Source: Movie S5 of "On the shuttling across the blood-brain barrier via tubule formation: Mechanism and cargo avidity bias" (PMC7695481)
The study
The authors ask how cargo that binds the receptor LRP1 is handled by brain endothelial cells, using synthetic vesicles (polymersomes) carrying different numbers of the LRP1-binding peptide angiopep-2. The cells are a polarized layer of the mouse line bEnd3 on a porous transwell membrane, a model of the blood-brain barrier.

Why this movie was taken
Live super-resolution (STED) imaging of a small part of one cell exposed to polymersomes with on average 22 peptides each, added on the apical (blood) side and loaded with the fluorescent platinum dye PtA2. Only polymersome signal is rendered; no cell outline, membrane or nucleus is shown. It is a 3D rendering seen from the bottom; Movies S3 and S4 are the top and side views. Colour is depth along the apical-to-basal direction, from blue (0 µm) to red (about 7 µm), not a second marker. Axes are in µm; the field is about 3.7 µm wide. One stack about every 6.7 s; the printed clock runs from 0 to 6 min 37 s. The delay between adding polymersomes and time 0 is not stated.

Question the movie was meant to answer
How are the polymersomes arranged in the cell at this resolution, and how do their shape, amount and depth change over time?

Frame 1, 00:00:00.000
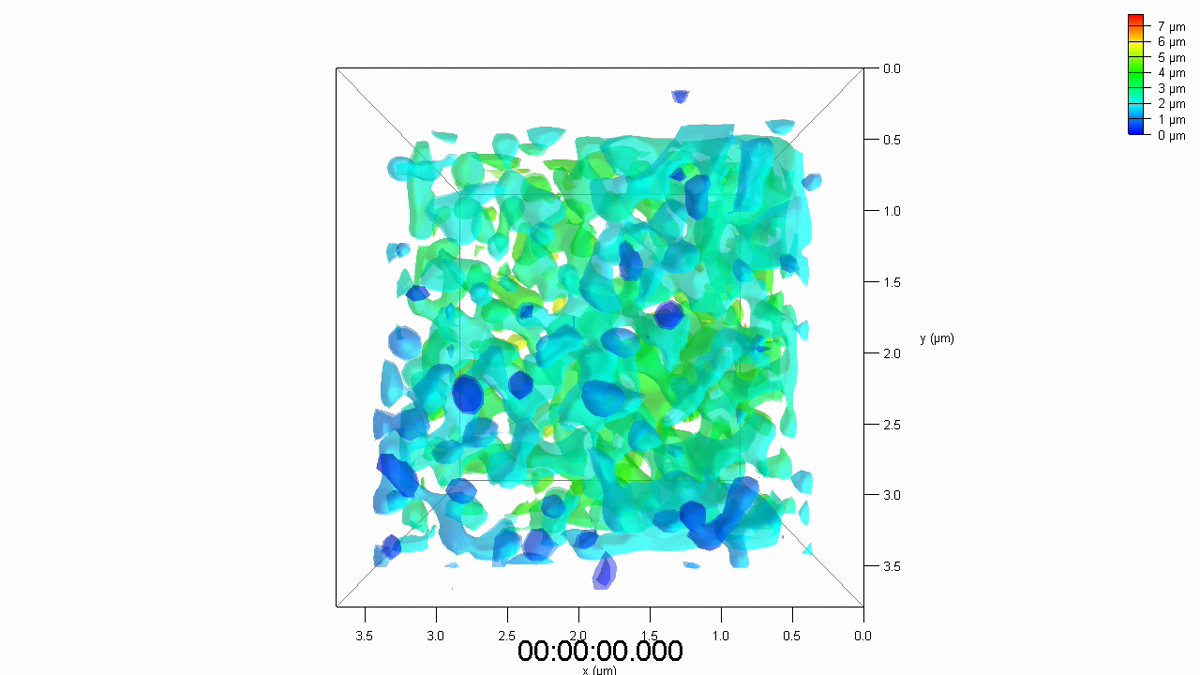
Brain endothelial cells form the blood-brain barrier: tight junctions block leakage between them, so large cargo must cross through the cell. LRP1 on the apical surface can bind ligands, enter with them and either send them toward lysosomes or carry them to the basal side. Angiopep-2 engages this receptor, and a polymersome bearing about 22 copies can bind several LRP1 molecules at once. Related work links this multivalency to the route taken: intermediate avidity favours tubular carriers stabilized by syndapin-2, higher avidity favours vesicles bound for lysosomes (PMC8882007). The movie tests which arrangement the cargo adopts and whether it shifts in depth.

At clock zero the cell is already heavily loaded, so uptake began earlier. Most cargo lies about 1.5 to 4.5 µm deep, as elongated, branching bodies that join into a porous meshwork. Separate compact bodies, some 0.2 to 0.3 µm wide, lie near 0 to 1 µm; they overlie the mesh in this view from below, so that end is probably basal. A similar fringe of compact bodies extends beyond 4.5 µm on the other side, a few past 6 µm, largely hidden by the mesh, so compact form marks both edges of the cargo. The mesh fits cargo packed in tubules, but crowded vesicles merged by surface rendering could look similar, and without a membrane marker neither compartment identity nor direction of travel can yet be assigned.

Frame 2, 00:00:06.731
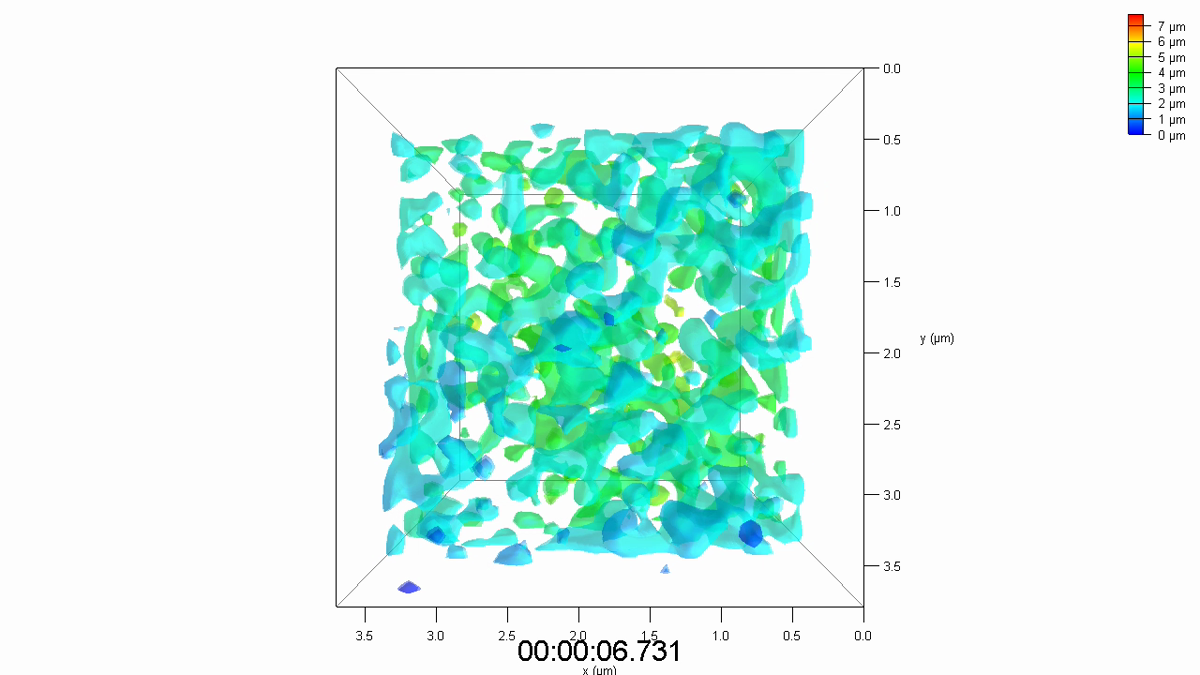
The polymersome cargo is rearranged within a single stack interval, while most of it stays at about 1.5 to 4.5 µm. The connected mesh has opened into shorter curved and rounded bodies with wider gaps between them, and few can be matched to a predecessor. Living carriers could do this: a displacement of only 0.2 µm in 6.7 s needs about 0.03 µm/s, and in other cells endosomal membranes make directed runs near 0.26 µm/s (PMC10690479), although most of those membranes only oscillate in place.

Both edges of the cargo are lost in step. Signal within 1.5 µm of the presumed basal face falls by about two thirds, and signal beyond 4.5 µm falls by about 60%, while the middle depths change much less. Release at the basal face would not empty the opposite edge, so dim signal dropping below the rendering threshold, from bleaching, focus or brightness change, explains this better. One interval shows neither exocytosis nor true tubule fission.

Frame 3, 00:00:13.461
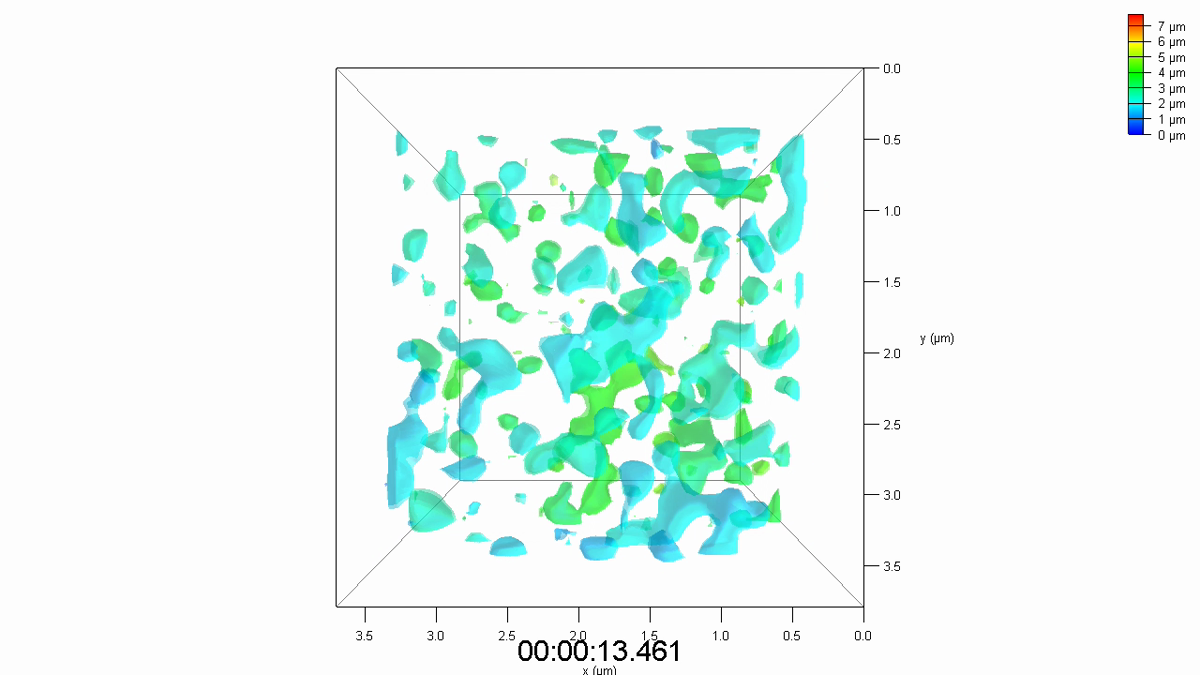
The cell shows far less polymersome cargo after one more interval, and the loss spans every occupied depth, heaviest at both edges. The last bodies at 0 to 1 µm are gone and only traces remain near 5 µm. As the mesh at 2 to 4 µm breaks up, the cargo proves to lie in two sheets, at about 2.0 and 3.5 µm, with a thinner zone between them. They could follow two surfaces of a flat cell, but no membrane marker tests this.

Cargo heading for basal release should become relatively richer toward that face, but no such shift appears, so the loss there is not specific evidence of exocytosis. Clearing so much cargo in 6.7 s would also be fast for vesicle fusion alone. Dye bleaching under STED light, or another fall in detected signal, is a likelier main cause, though cargo leaving this small field could contribute. Fading cannot be all of it: individual survivors cannot be traced reliably to particular bodies one stack earlier, so cargo probably also moves. The survivors include curved and arched bodies, which fit tubular carriers, but clustered vesicles remain possible.

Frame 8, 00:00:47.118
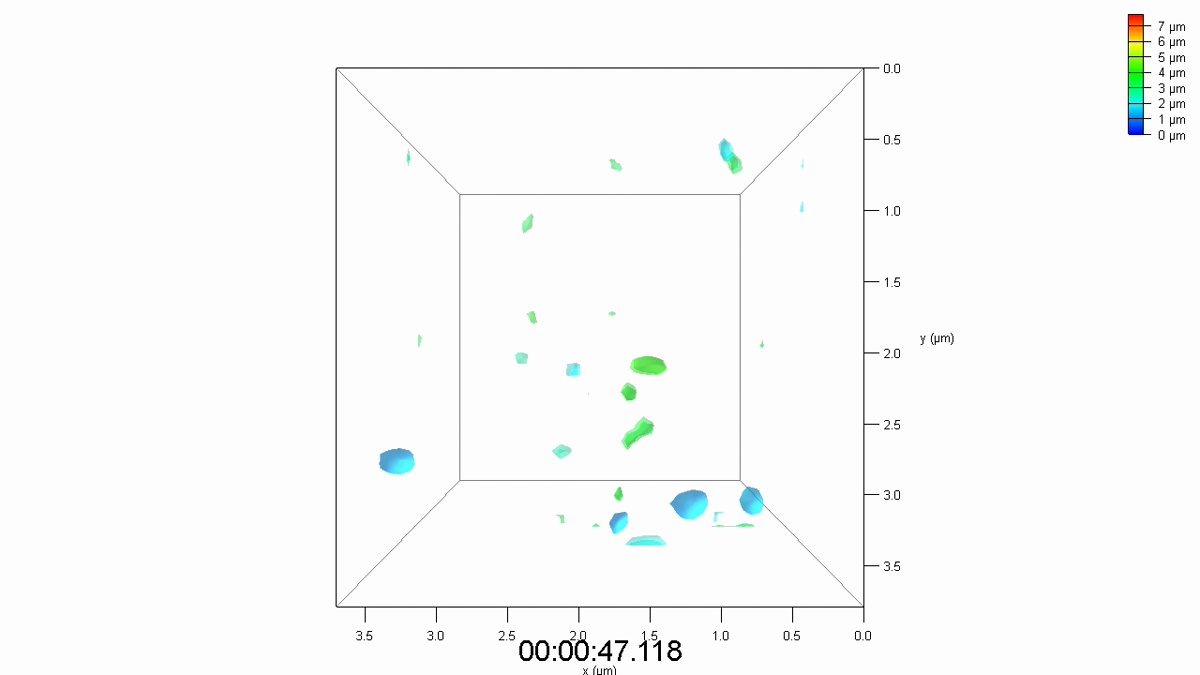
The cell's visible cargo falls to a scatter of small, separate bodies, but not by steady decline. It thins further by 20 s, returns as a dense, branching mesh at 27 s, stays plentiful at 34 s, then collapses over two intervals to a few per cent of its level at clock zero. The rebound means irreversible bleaching alone cannot explain the losses. Because cargo at every main depth rose and fell together across the field, focus or signal fluctuating around the rendering threshold is the simplest cause, although unbleached cargo entering from the surrounding cytoplasm could contribute.

During the collapse, the mesh gives way to short, curved rods at 40 s, then mostly compact remnants. A long body at about 1 to 2 µm near one margin is replaced by rounder bodies in the same place, which could reflect tubule fission or just fading of its thinner parts. Survivors lie at roughly 1 to 4 µm, with no build-up at the presumed basal face, so this near-disappearance still does not demonstrate basal release.

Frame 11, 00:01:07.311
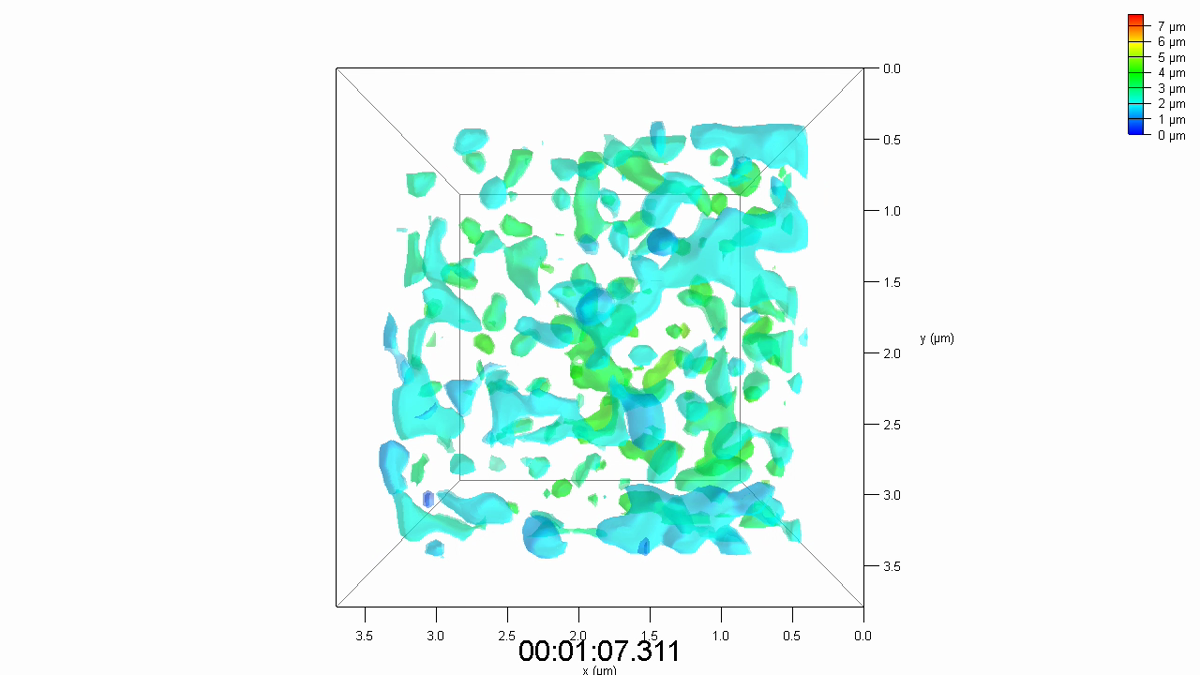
The cell's visible cargo rebounds for a second time, building over three successive stacks rather than appearing at once. Sparse remnants give way to more numerous compact bodies at 54 s, then rods and arches at 61 s, including one curved body about 0.6 µm long near 4 µm, and finally a crowded, branching network. This order would fit carriers arriving from neighbouring cytoplasm and then clustering or fusing, but signal rising above the rendering threshold would also enlarge and join bodies in the same sequence.

The refill spans roughly 1 to 4 µm, richest near 2 µm, with no front advancing from the apical side toward the presumed basal face. Only a few compact bodies return near 1 µm. Fresh apical uptake is therefore not evident, and redistribution of internalized cargo is more likely if the rise is real. Some patches at 2 µm are broad sheets, wider than the earlier rods, so they probably represent crowded carriers merged by rendering rather than single tubules.

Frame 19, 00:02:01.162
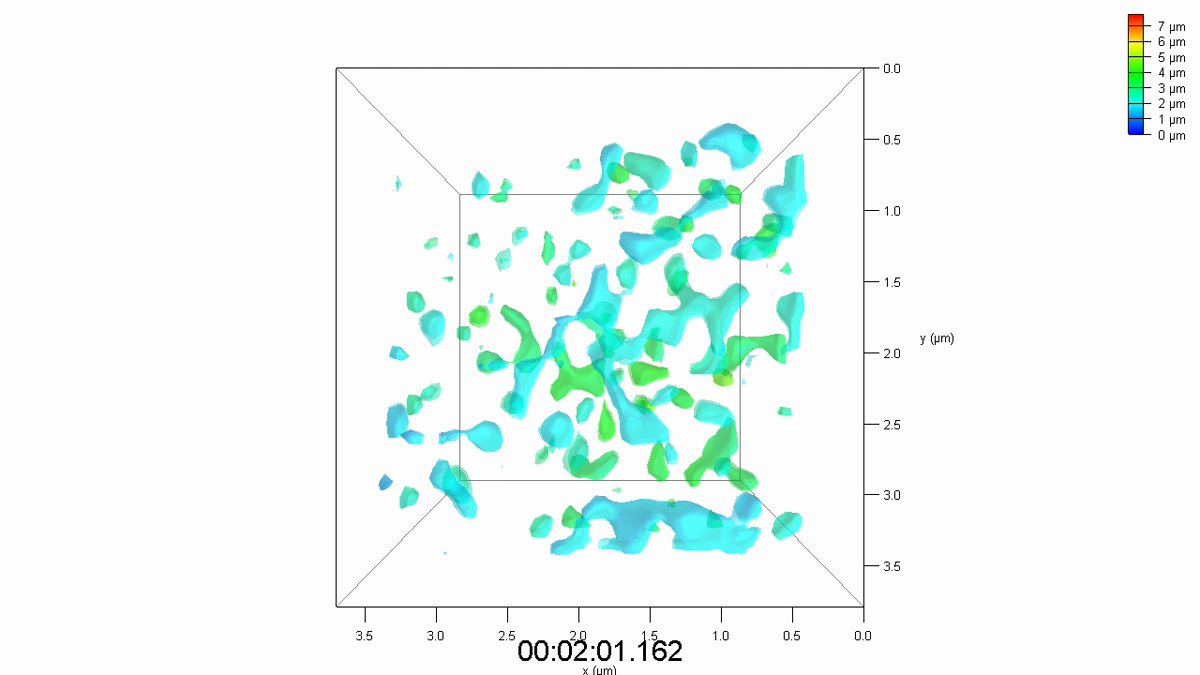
The cell keeps a dense cargo network for about 40 s, with repeated swings, then loses much of it. Visible cargo stays level to 1 min 14 s, dips by about a quarter at 1 min 21 s, partly returns, thins to 1 min 41 s, recovers almost fully at 1 min 48 s, and falls again over two intervals. What remains includes branched, curved bodies with arms roughly 0.2 µm wide, some extending 0.5 to 1 µm. These shapes fit polymersomes packed along tubular carriers, although rows of vesicles could still be merged by rendering. The apparent central ring combines bodies at about 2 and 4 µm, so it is not one closed tubule.

Cargo fills the same strip near one field margin, at 1 to 2 µm, in every stack, yet its outline is largely redrawn each time. A patch near one corner, at about 2 µm, is also usually occupied. What lasts is where cargo tends to be, not an individual carrier cluster; each place could be an accumulation site, or simply where signal is strongest. Cargo stays mainly at 1 to 4 µm, with no clear shift toward the presumed basal face within this minute.

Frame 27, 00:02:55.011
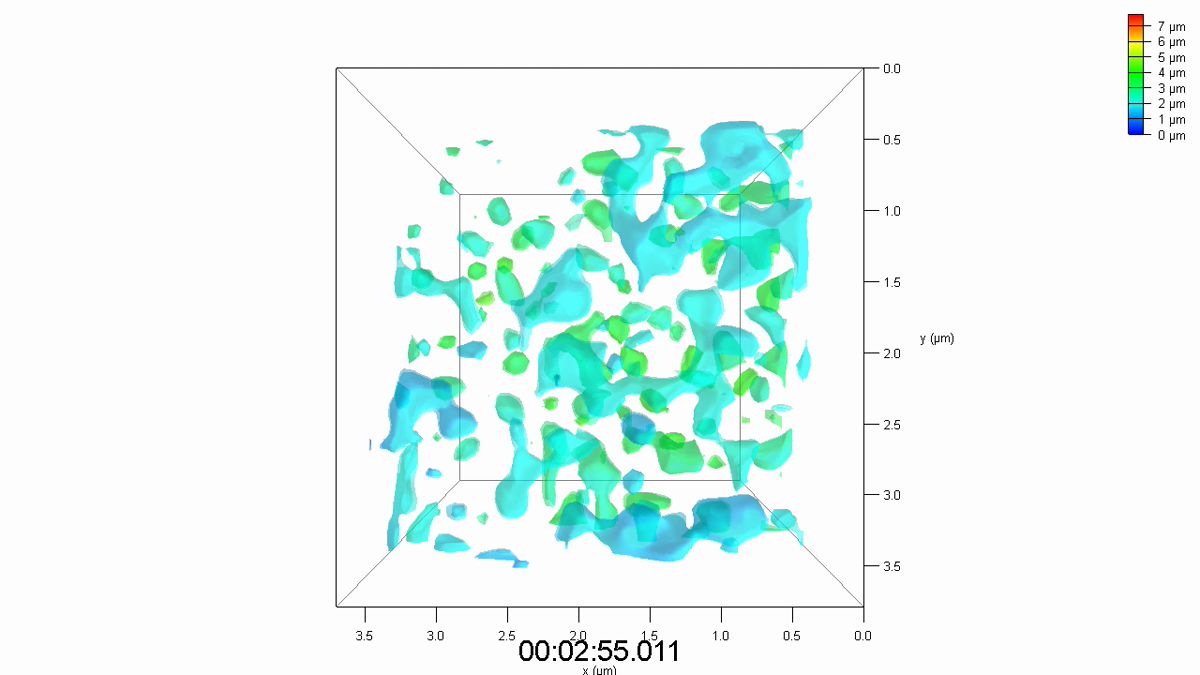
The cell's visible cargo nearly disappears for a second time, then returns to a dense network. Only scattered compact bodies remain at 2 min 21 s and 2 min 28 s. Short rods and round bodies return by 2 min 35 s, and broad, branching assemblies fill the field by 2 min 48 s. When sparse, the cargo again lies in two sheets, near 2.0 and 3.2 µm. Because both fall and recover together, a shared cause such as focus or signal crossing the rendering threshold seems likelier than many carriers independently leaving and returning, although cytoplasmic exchange may contribute.

The marginal assembly also shrinks to fragments, then rebuilds in the same place, so only its location persists. It could be a preferred accumulation site, or simply where signal is strongest. A loop near 4 µm at 2 min 8 s would fit a curved tubule or a ring of vesicles, but it does not persist. By the end the cargo's average depth is about 2.6 µm, against 2.7 µm when similarly plentiful at 1 min 7 s. So small a change could be focus drift and is not clear basal transfer.

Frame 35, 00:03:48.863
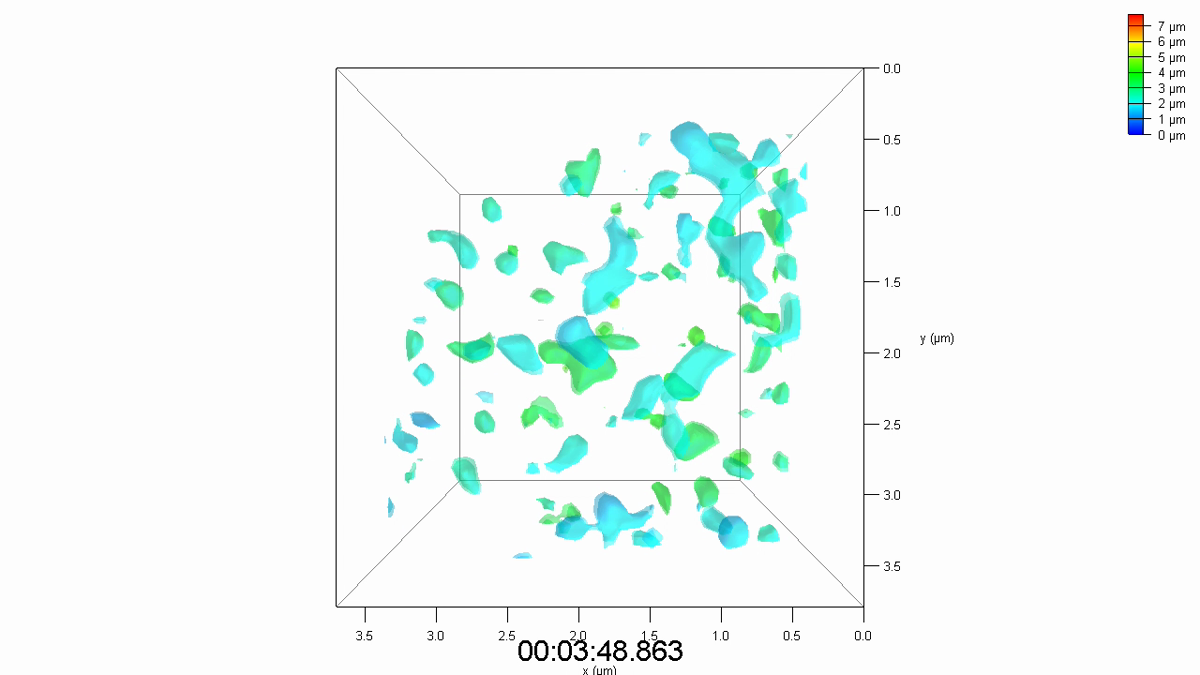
The cell's cargo network breaks down again, over about 40 s and with a brief partial recovery at 3 min 15 s, then begins to return. Branched sheets thin by 3 min 2 s, separate into rods and rounded bodies by 3 min 22 s, and leave sparse remnants from 3 min 29 s to 3 min 42 s, with the low point at 3 min 35 s, before larger bodies reappear. A shared rise and fall in detected signal still explains most of this.

The assembly at 1 to 2 µm near one margin is still substantial at 3 min 29 s while the interior is sparse. That is an ordinary excursion for this strip, and it is gone one stack later, so it does not show cargo being redistributed toward the margin.

Near the centre, around 3 to 4 µm, a curved rod gives way to compact bodies, and a thin arc appears there at 3 min 29 s. Bodies elsewhere are also replaced from stack to stack, so these need not be one tubule breaking and reforming; cargo may gather in that area repeatedly. Cargo at 1 µm decreases, which alone does not show basal release.

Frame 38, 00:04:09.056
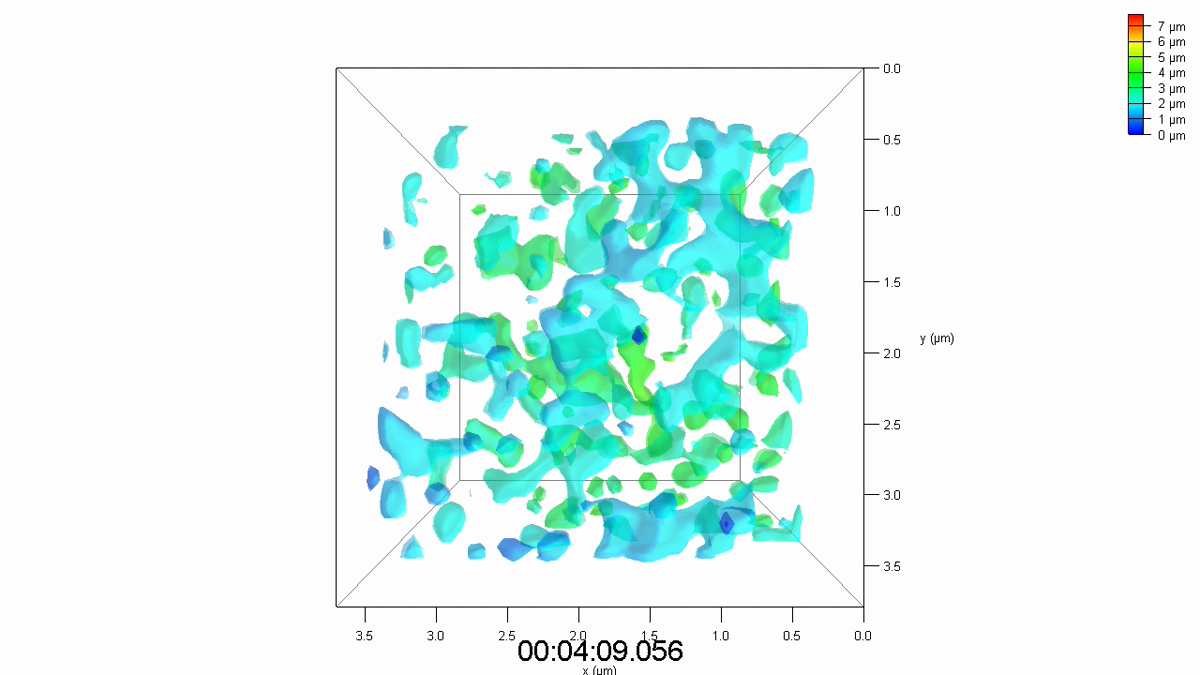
The cell's cargo network rebuilds for another cycle, and most of the gain comes in the last interval. At 3 min 56 s the interior is still sparse, by 4 min 2 s arches and curved bodies up to about 0.5 µm long have multiplied, and at 4 min 9 s broad sheets join into a porous mesh. Cargo rises at 2 µm and at 3 to 4 µm together, which again fits a shared rise in detected signal, with crowded carriers merged by rendering.

The marginal assembly at 1 to 2 µm enlarges slightly at 3 min 56 s while much of the interior thins, then merges into a sheet. The difference is small beside its usual stack-to-stack variation, so local redistribution is not established.

Compact bodies also reappear near 0 to 1 µm, mostly toward the margins. They could be carriers reaching the presumed basal face, but they return as everything brightens and without matching loss from deeper cargo, so they do not yet show delivery. One overlies a rod near 4 µm, but the depth gap argues against a single carrier.

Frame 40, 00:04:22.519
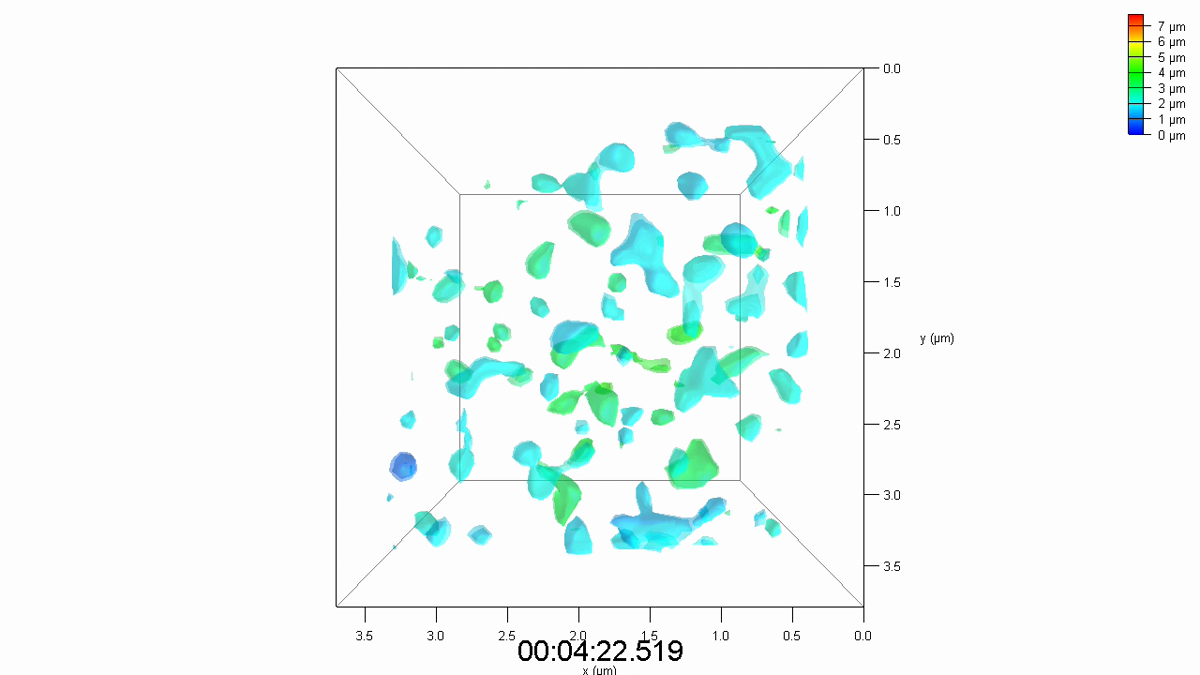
The cell's dense cargo network breaks down again, by about a third in each of two intervals. By 4 min 16 s the mesh has separated into sheets, rods and compact bodies; by 4 min 23 s these are smaller and more widely spaced. Cargo is lost at 2 µm and at 3 to 4 µm together, so falling detected signal again explains most of the loss better than mass export. Fading is not the whole story, because the remaining bodies overlap earlier ones at the same depth barely more than chance allows, so cargo probably also moves between stacks.

The marginal assembly at 1 to 2 µm first contracts to a smooth band about 1.5 µm long, then shortens to about 1 µm with a narrow projection that the band lacked. This could be a tubule extending or a neighbouring carrier joining it, but outlines elsewhere also change completely at this pace, so neither is established.

The compact bodies closest to 0 µm vanish over the same interval or two, and only one prominent body remains near 1 µm. Their brief return therefore gives no evidence of sustained basal delivery.

